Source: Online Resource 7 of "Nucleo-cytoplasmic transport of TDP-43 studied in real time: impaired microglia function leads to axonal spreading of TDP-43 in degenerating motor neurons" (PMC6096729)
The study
The authors express fluorescently tagged human wild-type TDP-43, a protein that forms deposits in ALS and FTLD, in single spinal motor neurons of living zebrafish larvae (3–5 days old). They injure a chosen neuron with a focused 405 nm UV laser and film it by confocal microscopy, with microglia present or depleted.

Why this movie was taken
It follows one targeted neuron at high magnification. It matches the paper's figure of a neuron imaged without functional microglia (PU.1 morpholino knockdown); the movie caption itself does not state the depletion. Magenta is mTagBFP, a cytoplasmic marker; green is eGFP-TDP-43; both are driven by the mnx1 promoter. Single merged panel. The first frame is labelled Pre-UV, with the nucleus and cell body outlined; later frames are labelled Post-UV. The printed clock runs from 0 to 341 min; the frame interval is not stated. Scale bar 2 µm.

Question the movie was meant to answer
What happens to the shape of the neuron, and to the location of its cytoplasmic marker and TDP-43, after UV injury, and when?

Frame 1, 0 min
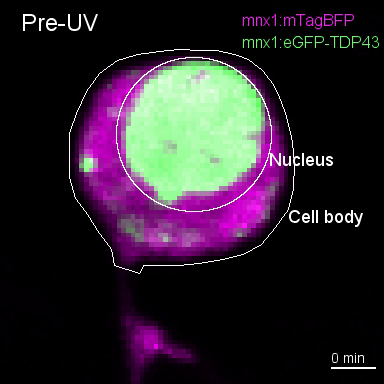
A single spinal motor neuron sits here before injury, with TDP-43 held where a healthy neuron normally keeps it. TDP-43 is an RNA-binding protein that works mainly in the nucleus, regulating splicing and transcript stability. In cultured cells it is actively imported but leaves mainly by passive diffusion, its proposed export signal not being needed (PMC5935693, PMC5935713), and RNA-bound assemblies too large to escape help retain it (PMC10931518). Its nuclear enrichment therefore depends on import, RNA binding and an intact nuclear envelope. In this cell eGFP-TDP-43 fills the roughly 6–7 µm nucleus, with a few small poorer spots that may be nucleolar or other excluded domains. mTagBFP fills the cytoplasm and seems to be in the nucleus too, at least as strongly, as expected of a small protein that diffuses through nuclear pores, although bleed-through from the intense TDP-43 signal is possible.

A little TDP-43 already lies outside the nucleus: one compact spot near the cell edge and fainter patches in the cytoplasm. These could be RNA granules, vesicles or small accumulations from overexpression, so later puncta cannot automatically be blamed on the UV.

The soma is rounded and smooth, about 10 µm across, and continues into a thin process that widens and branches away from it, consistent with an intact neuron. The laser will now test whether damage breaks this compartmentation, and whether shape or protein location changes first. Microglia were probably depleted, so dying material may not be cleared promptly.

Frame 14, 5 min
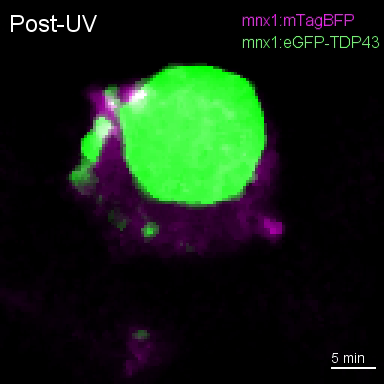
Within five minutes of UV, the neuron's cytoplasm is already disturbed while its nucleus still holds TDP-43. eGFP-TDP-43 fills a smooth nucleus of about the same size, so there is no sign yet of nuclear collapse or wholesale leakage. mTagBFP has dropped by more than half in nucleus and soma alike, yet what remains still fills the whole cell. That even dimming is better explained by bleaching, since the 405 nm light excites this protein, than by rupture. The Pre-UV image was also sampled more coarsely, so its brightness may not be directly comparable.

Outside the nucleus, TDP-43 now forms larger clumps along one flank of the soma, partly overlapping condensed mTagBFP, plus scattered puncta. Cytoplasm there is probably being packed into blebs or damaged compartments, perhaps enlarging deposits present before injury. The soma's edge is ragged.

The process can no longer be traced from the soma, through breakage, bleaching or a focal shift, but a faint mTagBFP patch remains near its former branch point. That patch now holds a small TDP-43 spot where none was visible before, so TDP-43 may be gathering in the neurite as well as the soma.

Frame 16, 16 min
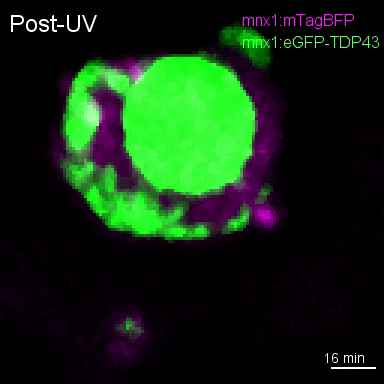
The injured neuron is swelling slightly and rapidly building up TDP-43 in its outer cytoplasm. By 11 min, eGFP-TDP-43 clumps line one flank and the base of the soma. By 16 min they have enlarged and partly joined into a thick, lumpy crescent, and another patch lies at or just beyond the soma's opposite margin. The spot in the process remnant brightens too. The soma's outline is about a tenth larger than at 5 min, and mTagBFP still fills it without further loss overall, so the plasma membrane has probably not yet failed.

Eleven minutes is short for making and maturing that much new eGFP, so existing protein is probably redistributing: leaving the nucleus, condensing from a diffuse cytoplasmic pool, or both. The nucleus remains smooth but is roughly a tenth smaller in section than at 5 min, which fits some loss of content; its saturated signal would hide a fall in concentration. TDP-43 is not simply spreading through the cytosol, since mTagBFP-filled cytoplasm between nucleus and crescent stays poor in it. Capture in peripheral condensates or damaged membrane compartments is possible, though a focal shift could add to the apparent growth.

The crescent sits mostly within the mTagBFP outline, which weakens my earlier bleb suggestion.

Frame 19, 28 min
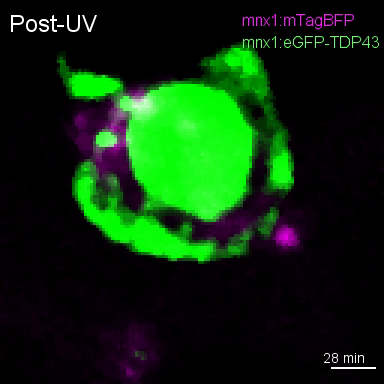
The injured neuron swells until 22 min, then abruptly loses much of its soluble marker while TDP-43 stays concentrated in the nucleus and around the soma's edge. By 22 min eGFP-TDP-43 forms a broken ring around most of the cell, whose section is now about a quarter larger than at 5 min. By 28 min the ring has become angular: the basal crescent is thicker and smoother, and clumps project from the upper soma, one with a thin tail. That is the first clear distortion of the soma, perhaps from blebbing, cortical contraction or a retracting process.

Between 22 and 28 min, mTagBFP falls by about half in the nucleus and fades from much of the cytoplasm, but persists in patches near the nucleus. The mTagBFP bead beside the cell does not dim, so neither bleaching nor focus easily explains the soma's loss. Swelling followed by sudden loss of a soluble protein suggests leakage through a damaged plasma membrane, with the bead perhaps a sealed fragment, although the whole field also moves by nearly 1 µm. TDP-43 is probably retained by binding or condensation.

The nucleus becomes slightly pointed and is now nearly a fifth smaller in section than at 5 min. This fits some TDP-43 having moved outward, though shrinkage alone does not show where the peripheral protein came from. The projecting clumps keep blebbing possible.

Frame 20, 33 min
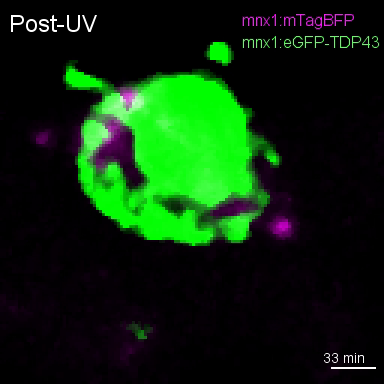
The neuron's soma is contracting around its nucleus, and pieces of cytoplasm seem to be separating from it. The upper flank that carried a broad eGFP-TDP-43 clump at 28 min has drawn in to the nuclear edge, leaving a TDP-43-rich droplet about 1 µm across outside. That droplet is probably a bleb or process remnant from the clump, though a link out of the focal plane could persist. The other clump is now a tapered projection joined to the soma.

TDP-43 now bridges nucleus and peripheral shell in places, cutting the mTagBFP-containing cytoplasm into a side pocket and a basal slit. The nucleus shows no obvious shrinkage, so cytoplasmic loss probably brings the two TDP-43 pools together. Local nuclear envelope leakage could also contribute, but saturated signal hides the boundary. mTagBFP persists in the bead beside the cell, and a fainter one appears on the opposite side, fitting fragmentation alongside leakage.

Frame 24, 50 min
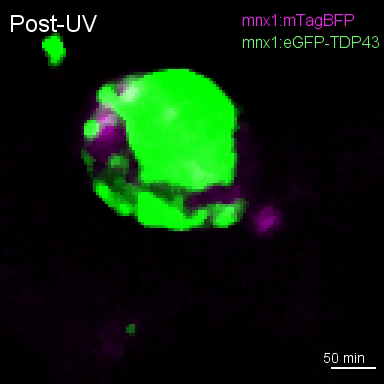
The injured neuron is shedding pieces and shrinking, and its peripheral TDP-43 shell has stopped growing and is breaking up. The tapered eGFP-TDP-43 projection has separated by 39 min, then rounds into a droplet about 2 µm from the soma. Loss of its visible link and rounding fit a membrane-bound fragment pinching off. The other droplet vanishes by 39 min, perhaps by drifting out of focus, so it does not demonstrate clearance.

The soma narrows from roughly 8 to 7 µm, while the shell's side thins into separate clumps and the basal deposit stays dense. TDP-43 there may be condensing, dispersing or leaving with fragments, though focal drift could add to the loss. mTagBFP persists weakly in the side pocket, while the neighbouring bead dims and broadens.

The nucleus remains full but becomes more angular and perhaps slightly narrower. Its basal boundary with the shell is now clearer, so the lower bridges at 33 min were probably contact or overlap rather than lasting fusion; the upper connection remains.

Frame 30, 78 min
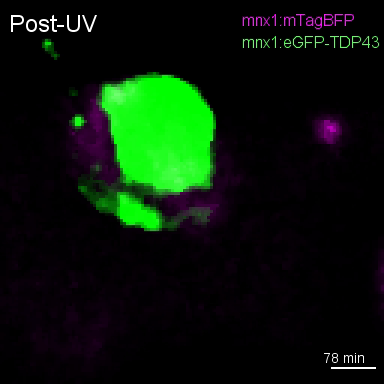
The neuron is now losing its peripheral TDP-43 shell while the nucleus keeps its load. The eGFP-TDP-43 clumps fade step by step: the one at the far basal corner is faint by 67 min, the side deposit shrinks to a dim mesh with one clear and one faint punctum above it, and the dense basal mass shrinks to a block about 2 µm long. The detached droplet fades too. The deposited protein may be dispersing, leaking or being degraded. Bleaching or focal drift could contribute, and saturation would hide any matching loss from, or return to, the nucleus.

The cytoplasm is emptying as well: mTagBFP thins to a weak, ragged halo, fitting continued leakage. The bead beside the cell disappears between 61 and 67 min as one of similar brightness appears about 5 µm away, then moves less than 1 µm. A loose fragment may have moved, or these may be two fragments.

The nucleus narrows slightly without visible fragmentation. Its upper flank projection is gone by 78 min, so the connection I described as remaining was not lasting.

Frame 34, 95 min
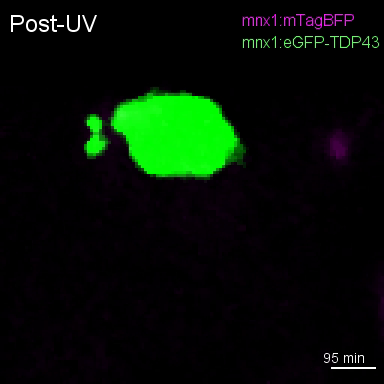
The neuron's soma appears to collapse between two time points, after a long decline. Between 78 and 84 min, the mTagBFP halo, the marker left in the nucleus and the basal eGFP-TDP-43 block all disappear, leaving a compact TDP-43-rich body that then changes little. Loss of the last cytoplasm is the simplest reading, but much of the soluble marker had gone long before, so this step does not date the plasma membrane's failure. The neighbouring mTagBFP fragment, the distant TDP-43 droplet and the flank puncta all shift by about 1 µm together, and the fragment dims by about 40%, so a changed optical plane probably exaggerates the collapse. Those landmarks remain visible, which argues against focus explaining all of it.

The body flattens from about 5 µm to just under 4 µm in depth, and its outline becomes angular with a short tapered end. This may be nuclear condensation after support from the cytoplasm is lost, but the body could also include cytoplasmic TDP-43 pressed against the nucleus, so it can no longer be called purely nuclear.

Two TDP-43 droplets sit beside the body, faintly linked to it at 84–89 min. Their positions match the two puncta already on that flank at 78 min, so they are probably remnants of the shell rather than newly pinched buds. By 95 min they join each other. The more distant fragment vanishes, which does not prove clearance.

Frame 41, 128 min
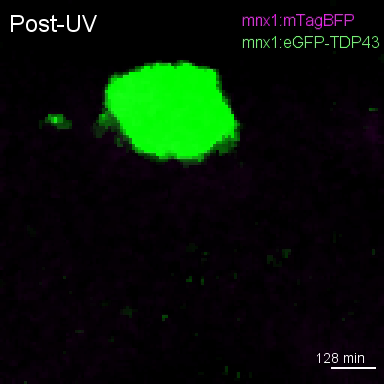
The neuron's collapsed remnant persists as a compact TDP-43-rich body, with no sign of clearance or nuclear fragmentation. Held together by binding or condensation, eGFP-TDP-43 remains saturated in it while the last mTagBFP fragment nearby dims and drifts away. This persistence fits microglial depletion but cannot prove it, as no phagocyte is labelled here.

The two TDP-43 droplets separate again by 100 min and shrink by 106 min, so their joining at 95 min was contact or a transient bridge, not lasting fusion. Only one small droplet is evident at 117 min. An elongated, bridged fragment appears at 123 min, then gives way to a faint droplet about 2 µm from the body, suggesting loose debris still moving around it.

Between 117 and 123 min the body seems to thicken from about 4 to nearly 5 µm. Swelling or unfolding is possible, but scattered bright specks appear simultaneously, so higher detection sensitivity or refocusing is likelier; neither those specks nor the larger outline establishes TDP-43 release.

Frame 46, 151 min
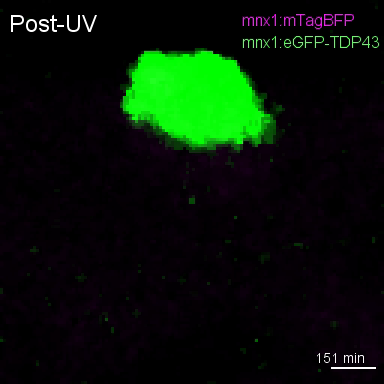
The dead neuron's remnant remains compact and full of TDP-43, and its changes are now confined to its edges. A small eGFP-TDP-43 clump brightens against one flank by 140 min, is joined to the body by a short projection at 145 min, and is part of a blunt corner by 151 min. At the opposite end, a dim fringe becomes a brighter, lumpy extension, so the body lengthens from about 6 to nearly 7 µm. Passive settling or re-adhesion of sticky, TDP-43-rich debris is likelier than active movement, though rotation or refocusing could produce the same outline.

The separate droplet at 128 min is gone by 134 min. It may have joined the flank clump or left focus, so this is not evidence of clearance.

Thickness stays near 4.5 µm, arguing against ongoing swelling, and the nucleus does not visibly break up. No distinct mTagBFP compartment remains. The scattered specks change position between frames, fitting detector noise better than spreading TDP-43.

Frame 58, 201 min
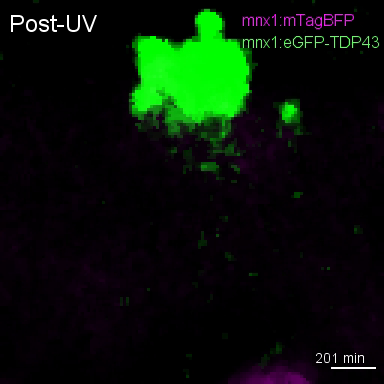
The dead neuron's remnant, compact since its collapse, is starting to come apart. The extension that formed by 151 min thins to a faint tether by 168 to 173 min, and its tip rounds into an eGFP-TDP-43 droplet about 1 µm across, with no clear link by 196 min. The re-adhesion I suggested was therefore not lasting.

Notches on opposite flanks divide the body into unequal lobes. From the larger lobe a small peak shows at 179 min and a short knob about 1 µm wide at 190 min; it is almost flat again at 196 min, then stands out as a necked bud about 1.2 µm wide at 201 min. It may protrude and withdraw, or move through the optical section, before becoming prominent. The lobes could be nuclear fragments or clumped debris, since saturation hides internal boundaries. The remnant may be disintegrating passively or being pulled by unlabelled neighbouring cells; active blebbing is unlikely after membrane failure.

From 162 min, faint TDP-43 specks gather beneath the body far more densely than in the tissue further away, and increase by 201 min, so some are probably shed protein rather than detector noise. mTagBFP emerging over 10 µm away probably marks another mnx1 cell drifting into view, not this neuron's recovery.

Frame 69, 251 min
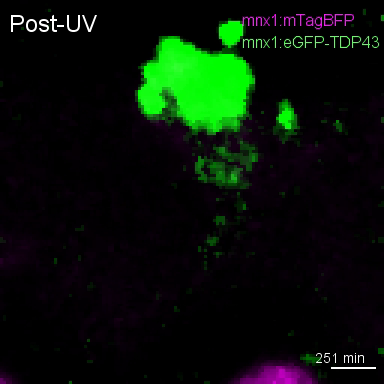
The dead neuron's remnant is shedding small TDP-43-rich pieces while its core holds together. The bud seen at 201 min stays broadly attached to 224 min. Its neck then narrows, and by 251 min it is a nearly round droplet about 1 µm across with only dim signal beneath it, so a thin link may persist. Rounding and necking fit passive pinching of cohesive material, though tugging by unlabelled cells is possible.

Beneath the body, the faint eGFP-TDP-43 fringe under the smaller lobe fades between 224 and 235 min, while a separate, uneven mesh forms and persists, now 2–3 µm wide. The mesh is probably shed debris, either trapped between cells or taken up by an unlabelled neighbour; its position supports real shedding over detector noise.

The body remains about 5 µm wide and the cleft between its lobes neither deepens steadily nor splits it, so my suggestion of imminent disintegration was too strong. The older side droplet also persists, giving no sign of prompt clearance.

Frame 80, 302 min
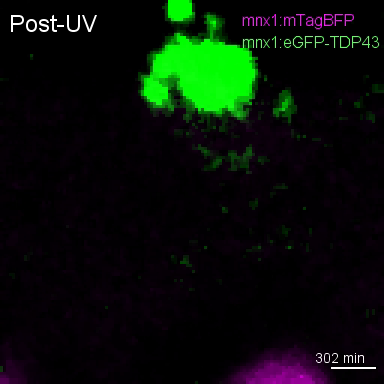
The dead neuron's remnant is still breaking up by losing pieces from its edge, now from a different corner. The eGFP-TDP-43-rich corner opposite the first bud lengthens by 280 min, becomes a column by 291 min, and by 302 min a piece just over 1 µm wide lies about 0.6 µm from a short stub. Elongation then separation fits cohesive material being drawn out and pinched off, passively or by unlabelled neighbours. The piece now reaches the edge of the imaged field, so its full shape cannot be judged, and a link outside the focal plane remains possible.

The first bud was not pinching off for good at 251 min: it is broadly rejoined by 263 min, then narrows and dims to a faint knob by 302 min. It could be dispersing or leaving focus.

The core stays about 5 µm wide, but its small lobe shrinks and its connection thins. The mesh beneath the body breaks into sparse patches after 285 min, its covered area falling by about half within six minutes, while the side droplet fluctuates and ends dim. Dispersal or degradation could explain this, but the neighbouring mTagBFP cell also blurs, so focal drift may contribute and clearance is unproven.

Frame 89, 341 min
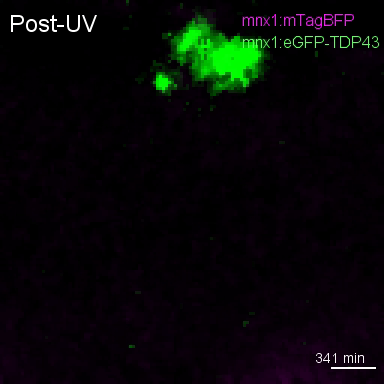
The dead neuron's remnant holds together until 330 min, then seems to lose much of its TDP-43, though focal drift probably explains a large part: the neighbouring mTagBFP cell has been fading since about 308 min and dims sharply again in the last frame. Until 330 min the eGFP-TDP-43 core stays about 5 µm wide and loses area only slowly. The detached corner piece stays separate or nearly so whenever it is in view, but it lies at the edge of the field, drops out at 319 min and returns at 324 min. The small lobe keeps a link, so the thinning I described at 302 min was not lasting. Shed TDP-43 beneath the body keeps shifting without building up.

At 336 min the core is patchy. By 341 min its bright area is about half as large, with a core about 2 µm across and dimmer, uneven material beside it. A dot under 1 µm wide sits apart where the small lobe was. The corner piece is gone from view, but only a sliver of it was in the field at 336 min, so it cannot be called cleared. This could be late fragmentation, dispersal or uptake by an unlabelled cell, or an optical section grazing the remnant's edge. TDP-43-rich debris therefore outlasts the soma's collapse by over four hours, but its final clearance remains unproven.

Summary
TDP-43 is an RNA-binding protein kept mainly nuclear by import and RNA binding, whereas free mTagBFP reports the soluble contents of the cell. Before UV, this motor neuron had a rounded soma about 10 µm across, a traceable process, a TDP-43-filled nucleus and only a few cytoplasmic TDP-43 patches. By 5 min mTagBFP had dimmed evenly in nucleus and cytoplasm, probably mostly by bleaching. From 5 to 22 min the soma swelled by about a quarter in section, the nucleus shrank by about a fifth, and eGFP-TDP-43 built up at the soma's rim into a broken shell, with a spot in the process remnant too. Between 22 and 28 min much of the remaining mTagBFP was lost abruptly while the bead beside the cell kept its signal, the best candidate for plasma membrane failure. Between 28 and 50 min the soma contracted and pieces separated, and by 78 min the shell had largely faded. Between 78 and 84 min the last halo vanished and a compact TDP-43-rich body remained, though a jump of the field exaggerates this step. The remnant then persisted, became lobed and shed material from about 162 min, with a marked loss of signal only at 341 min, when focal drift was likely.

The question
The movie answers this partly. The sequence is: mTagBFP dims (5 min), TDP-43 accumulates peripherally while the soma swells (11–22 min), soluble marker is lost and the soma distorts (28 min), then contracts (33–50 min) and collapses (78–84 min). The 0 and 22 min frames show the relocation, and 95 min shows the collapsed remnant with almost no mTagBFP. The 201 and 341 min frames show TDP-43-rich debris persisting.

It cannot show how much TDP-43 left the nucleus, because that signal is saturated, or fully separate mTagBFP leakage from bleaching and focal drift. The Pre-UV image was sampled differently, so brightness before and after UV is not strictly comparable. With one neuron, no unirradiated control and no microglial label, neither UV specificity nor an effect of microglial depletion on clearance can be established. In two companion movies, TDP-43 residue is gone by about 3 hours in one neuron and remains beyond 5 hours in another, so persistence alone says little about microglia.

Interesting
1. TDP-43 collects at the soma's rim, sparing much of the mTagBFP-containing cytoplasm beside the nucleus, while the soma swells and the nucleus shrinks. It may condense near the cell cortex or enter damaged compartments. I am confident of the pattern but not the cause. Membrane and stress-granule markers, with photobleaching recovery, would test this; photoconvertible TDP-43 marked in the nucleus would reveal its source.

2. The peripheral shell largely fades before the soma collapses, so these deposits may be reversible or leak away rather than mature into stable aggregates. Confidence is moderate, given possible bleaching and drift. Unsaturated full-volume imaging, with and without proteasome or autophagy inhibitors, would help.

3. The remnant holds TDP-43 long after mTagBFP is gone and sheds roughly 1 µm pieces, while one bud nearly detaches, rejoins and then fades. TDP-43 may be bound to chromatin, RNA or a cohesive gel. Persistence is firm; its basis is a guess. A DNA label, RNA-binding-deficient TDP-43 and nuclear-localised GFP would distinguish specific binding from passive trapping, and labelled neighbours would test for tugging or uptake.

